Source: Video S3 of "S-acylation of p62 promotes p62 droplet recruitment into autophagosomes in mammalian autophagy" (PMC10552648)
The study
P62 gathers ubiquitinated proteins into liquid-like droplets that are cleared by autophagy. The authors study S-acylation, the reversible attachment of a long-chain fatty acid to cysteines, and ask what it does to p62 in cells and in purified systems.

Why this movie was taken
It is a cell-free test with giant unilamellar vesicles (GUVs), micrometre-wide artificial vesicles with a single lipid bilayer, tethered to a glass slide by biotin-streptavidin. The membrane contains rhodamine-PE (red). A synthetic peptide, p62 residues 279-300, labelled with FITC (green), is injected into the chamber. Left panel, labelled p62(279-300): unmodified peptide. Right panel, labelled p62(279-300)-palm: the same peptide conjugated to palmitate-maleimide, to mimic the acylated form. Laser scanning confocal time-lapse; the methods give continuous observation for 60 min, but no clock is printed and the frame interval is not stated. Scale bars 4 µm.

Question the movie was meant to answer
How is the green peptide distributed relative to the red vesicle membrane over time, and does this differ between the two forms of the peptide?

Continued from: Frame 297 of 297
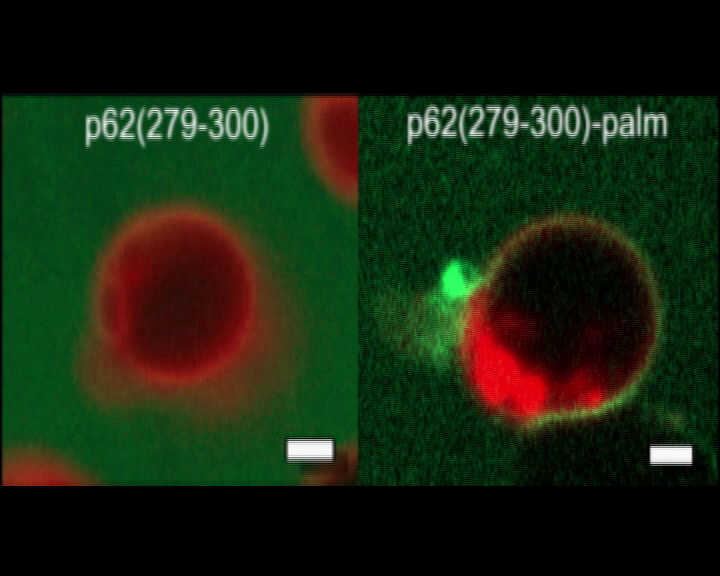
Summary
The system asks whether a 22-residue p62 peptide can hold onto a bare lipid bilayer, with no LC3 or other protein present. Only frame numbers give timing; the frame interval is unstated.

At frame 1, neither rhodamine-PE membrane carries detectable FITC. Both peptides reach the vesicles by frame 15, without binding yet detectable. The unmodified peptide fills the bath and stays there to frame 297, its edge signal never exceeding the bath by more than a few per cent. The palmitoylated peptide first exceeds solution on one flank at about frames 20–25, and its rim stands above solution all around by about frames 70–79. From about frame 129 it shows no clear further loading. Its bath falls mainly between about frames 110 and 160, then levels; the rim persists at about 1.5 times the bath on the upper side and twice it on the flank, as expected if the acyl chain sits in the bilayer and leaves slowly. Both lumens remain darker than their baths and rise and fall with them, which fits out-of-focus light and an intact barrier.

FITC-rich bodies appear beside the palmitoylated vesicle by frame 96, and one stays attached. Rhodamine-rich bodies inside gather into a crescent, then a heap, without obvious FITC.

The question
The unmodified peptide remains in solution and is excluded from the lumen, whereas the palmitoylated peptide collects on the membrane as well as remaining in solution. Frames 1, 36, 79, 207 and 297 show this: FITC enriched at the rhodamine-PE rim appears only with the palmitoylated form, weakly and on part of the rim at frame 36, all around by 79, and distinctly by 207 and 297. At frames 36–79 the two baths have similar signal, so unequal supply does not explain the difference.

The movie answers the qualitative question clearly, for these vesicles. It answers only partly how strongly and how fast binding occurs: enrichment is modest, early and late bath signals differ, and each condition has one main vesicle. The outer leaflet is inferred from adding peptide outside; the optics cannot resolve it. A companion movie from the study shows the same contrast with full-length GFP-p62, more strongly for the palmitoylated form; neither movie tests the natural thioester. In cells, S-acylation at Cys289/Cys290 is reported to enhance p62 droplet localization on phagophore membranes (PMC12249475).

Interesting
1. Rhodamine-rich bodies appear inside a palmitoylated-peptide vesicle that looked empty at frame 1. Its rhodamine rim fades to less than half by frame 129 where the patches have left, while total rhodamine in the slice changes little. Membrane already lining the inner face may therefore have detached and gathered; entry into the focal plane or inward budding also remain possible. Deflation can drive inward membrane structures in other GUVs (PMC6081385), but this vesicle's apparent radius falls only about 3%. The first patches precede detectable binding, and the companion palmitoylated vesicle loads strongly without a comparable crescent. Confidence in a peptide effect is low. Z-stacks before and after injection, with osmotically matched buffer and unmodified peptide on similar vesicles, would test it.

2. FITC-rich bodies touch the rim from frame 96. One later moves with the vesicle around frame 240, then follows it only sideways, shifting around the rim, yet the rim gains no spreading FITC. They may be acyl-chain assemblies that exchange peptide slowly. Adhesion is moderately certain; composition is not. Photobleaching recovery, light scattering without vesicles and a concentration series would help.

3. The contact with the neighbouring vesicle straightens at about frame 99 and stays FITC-rich to frame 297. Peptide might collect or bridge there, but two coated membranes could simply sum. Confidence in enrichment is low. Compare FITC-to-rhodamine ratios at contacts and free rims, and test peptide-dependent vesicle clustering.

